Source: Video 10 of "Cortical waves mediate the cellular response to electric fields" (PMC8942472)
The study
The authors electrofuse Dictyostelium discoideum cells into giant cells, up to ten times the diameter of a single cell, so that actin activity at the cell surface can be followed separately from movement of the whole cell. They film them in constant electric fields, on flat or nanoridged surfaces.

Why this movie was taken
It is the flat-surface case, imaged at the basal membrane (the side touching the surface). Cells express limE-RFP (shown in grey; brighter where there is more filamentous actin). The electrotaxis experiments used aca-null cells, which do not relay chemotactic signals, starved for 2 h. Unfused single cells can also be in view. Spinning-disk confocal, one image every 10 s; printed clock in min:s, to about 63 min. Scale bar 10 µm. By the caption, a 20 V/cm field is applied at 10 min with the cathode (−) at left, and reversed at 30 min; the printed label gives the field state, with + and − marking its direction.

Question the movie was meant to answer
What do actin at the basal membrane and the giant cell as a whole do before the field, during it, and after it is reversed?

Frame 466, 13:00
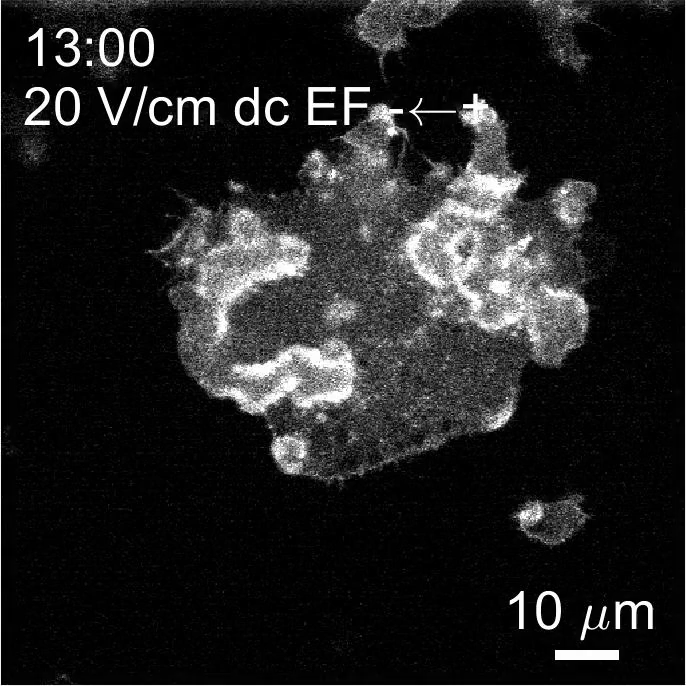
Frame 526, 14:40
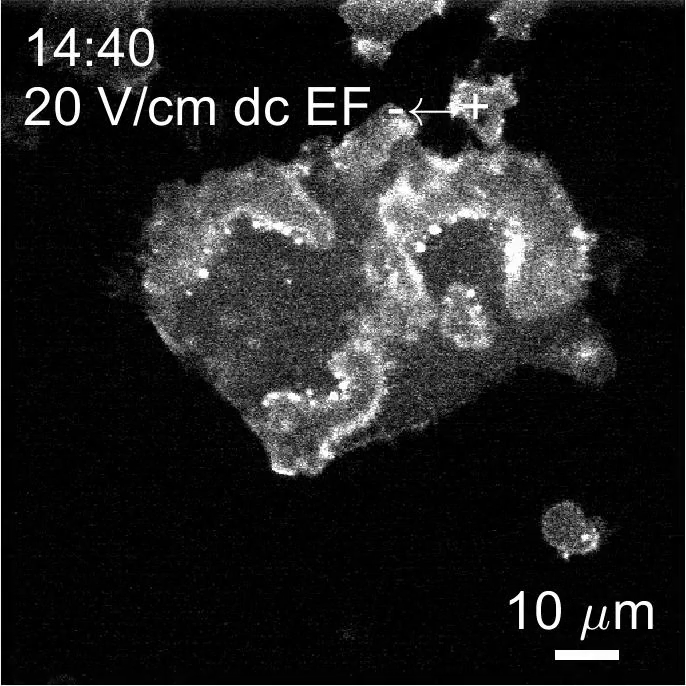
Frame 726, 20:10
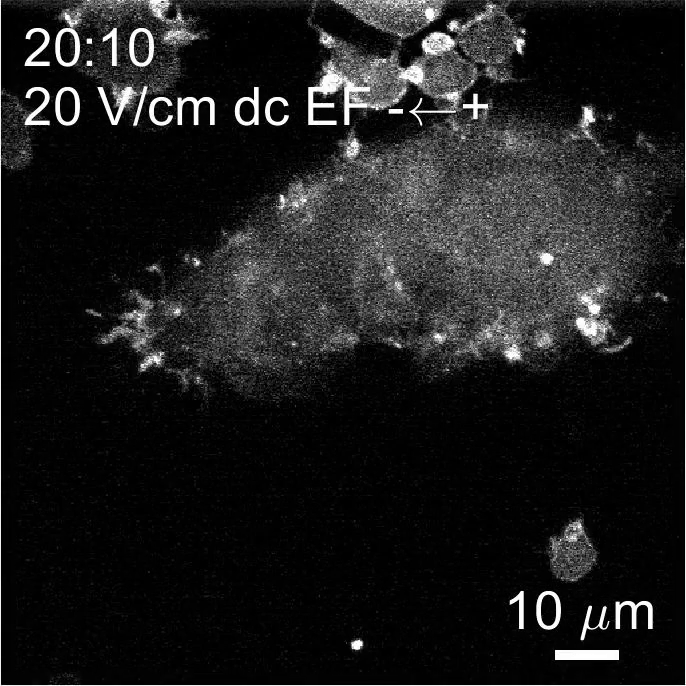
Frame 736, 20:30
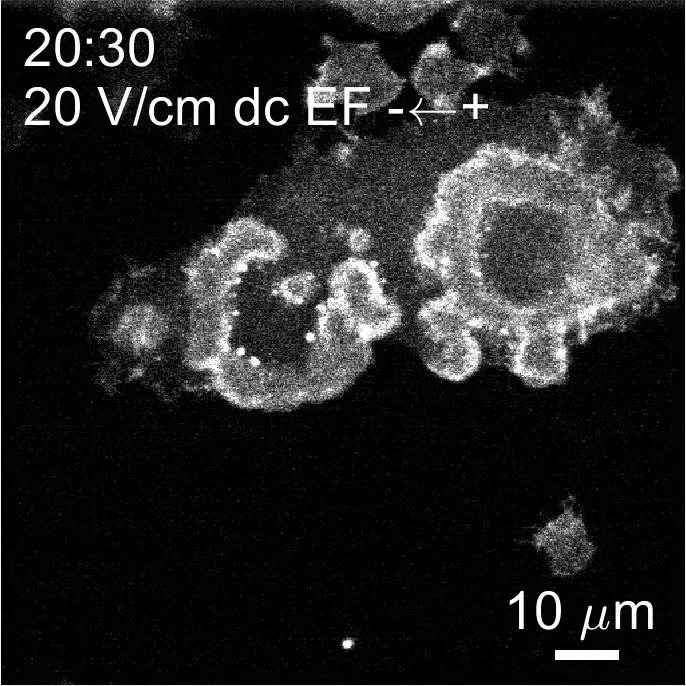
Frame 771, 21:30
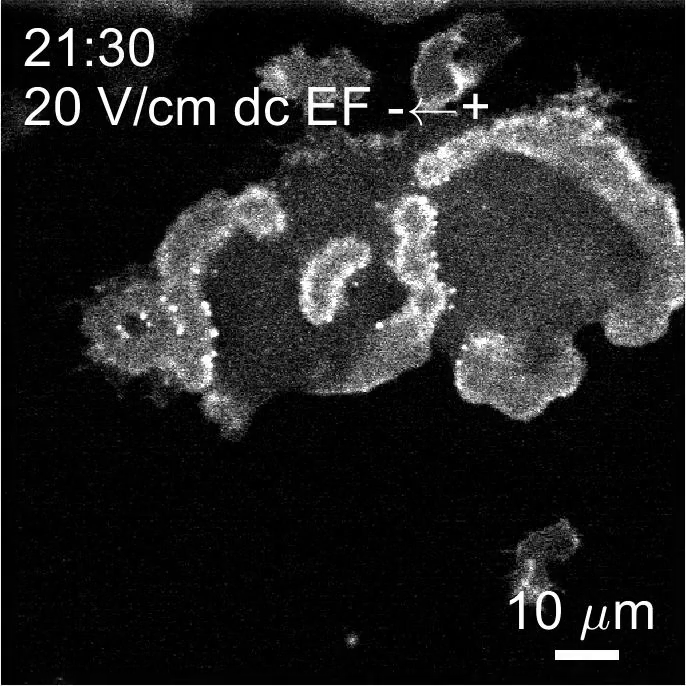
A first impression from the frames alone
Beads of F-actin line the wave's trailing border and can remain as a row after the band has moved off. Seen: at 14:30-14:40, 16:20 and 20:30, discrete limE-RFP puncta sit on the border facing the dim core, not on the outward border. At 18:10 they form an arc, spaced roughly 2-4 µm, that stands apart from the weakening bands and continues where no band remains. The pre-field rings (00:10-09:10) carry few or no such rows. Known: some giant-cell actin waves have two actin peaks flanking a PIP3 zone. Inference: a continuous trailing peak would not predict discrete foci left in place. The back of the wave may seed endocytic sites, adhesion foci or actin nodes that mark where membrane was excited. They may belong to mature broad waves and not to small rings, so the link with the field may be only through time.

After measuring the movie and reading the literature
Actin beads line the wave's receding edge
In two giant amoebae, small actin dots sit mainly on the retreating edge of waves on the underside of the cell, and in the one cell where it was tested they did not stay behind once that edge had moved on.

When an actin wave crosses the underside of a giant Dictyostelium cell, its advancing and retreating borders look different. The first reader saw F-actin dots on the side facing the dark core and suggested that they stay behind as a row. The first half holds in both flat-surface cells I could measure; the second fails in the one cell where I tested it.

What would settle the cause could not be run: no endocytic, nucleator or adhesion marker was imaged, and one image per 10 s cannot separate renewal from small movements.

I outlined the bands, found round spots with a detector that rejects ridges, and classed borders by their own movement. In the main cell at 13:20-18:20 and 20:50-22:40, receding borders carried 5.1-7.9 beads per 100 µm and advancing borders 0.6-0.9; the bias held in 43 of 48 images. In video 2, with no field, it was 30 beads against 5 at the strictest threshold, but only 79 against 48 at the loosest. Some peaks lie inside bands or on still borders, and the bias is weak at 40:50-45:10. An earlier count without bias used a failed mask. The dorsal plane shows no such rows by eye.

From 20 s after the border had withdrawn, old bead sites were occupied in 0-2% of cases, against 26% at 20 s where the border had stayed. At 10 s it was 6-22%, so a short lag is possible. The arc at 18:10 still marks a border: limE is 93-110 outside and 62-68 on the core side. Video 2 has core dots that last several images, and this test was not run there.

The field is not needed: the bias appears before it, after reversal, and in video 2. Image jumps near 13:00 and 20:30 forbid comparing bead numbers.

The best reading is short-lived actin foci tied to the receding border. Tracked beads moved about half as far as the border, which fits part carriage, part renewal. They could be a rear actin peak broken into nodes, or endocytic sites. In video 2 the PIP3 sensor falls across the same border, but a causal role of PIP3 is inferred.

Figure 3e of the source shows dotted rear borders without comment; the text passages found do not mention them. Several figure supplements were not opened. The nearest independent paper opened, PMC2851664, describes coronin at the back of waves and clathrin-linked actin patches, not a row on the border in the passages read. Absence from print is tentative.

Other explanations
1. Foci left in place as a trace of past excitation: against, occupancy 0-0.02 from 20 s after withdrawal in the main cell. For, a lag of about 10 s is allowed (0.06-0.22), and some core dots last several images in video 2, where the test was not run. Probability 0.1.
2. Ordinary clathrin-actin patches, spread everywhere and better seen on the dark core: against, leading borders face equally dark membrane yet carry 5-13 times fewer. For, actin patches coincide with clathrin in this organism, and 44 of 113 peaks in video 2 are away from borders. As sole cause 0.1; patches recruited to the border stay open.
3. Noise, or a bright ridge broken up by pixel noise: against, far fewer on leading ridges and beads followed over several images. For, the trailing ridge may be brighter or sharper than the leading one; the two were not matched for brightness. Probability 0.07.
4. Field-induced: against, present before the field and in video 2. Probability 0.05; an effect on number is untestable.
5. Adhesion foci: would be expected to stay on the substrate; not seen from 20 s. No marker. Probability 0.05.

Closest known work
Nearest: PMC8942472 itself (opened): the beads are visible in Fig. 3e, not described in the passages found. Nearest independent: PMC2851664 (opened at passages): basal actin waves in Dictyostelium with coronin at the back; small actin patches coincide with clathrin when waves are suppressed by a PI3K inhibitor. Same organism and surface; the passages read place no row of patches on a trailing border.
PMC3991602 (opened at passages): coronin at the back of waves and two membrane zones; no bead row in the passages read.
PMC3206032, PMC3199247, PMC2907310 (not opened; abstracts only): integrin engagement downstream of ventral waves in mammalian cells; pattern states; bistability.
Left as new: the counted bias to the receding border (2 cells) and the lack of persistence after it (1 cell). Specialist papers on giant-cell waves and formins, recalled from memory, were not returned by the search and are unread leads.

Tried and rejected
A first run returned no output. The first leading/trailing count showed no trailing bias; it was discarded because the cell mask filled the whole frame and ridge pixels counted as peaks. The redone mask was checked by overlay. 'Row continues where no band remains' was rejected by profiles across the arc. Field comparison of bead number was rejected because of image jumps. Ridged movies were set aside as untestable. Not run: left-behind test in video 2, brightness-matched ridges, PHcrac intensity at beads.

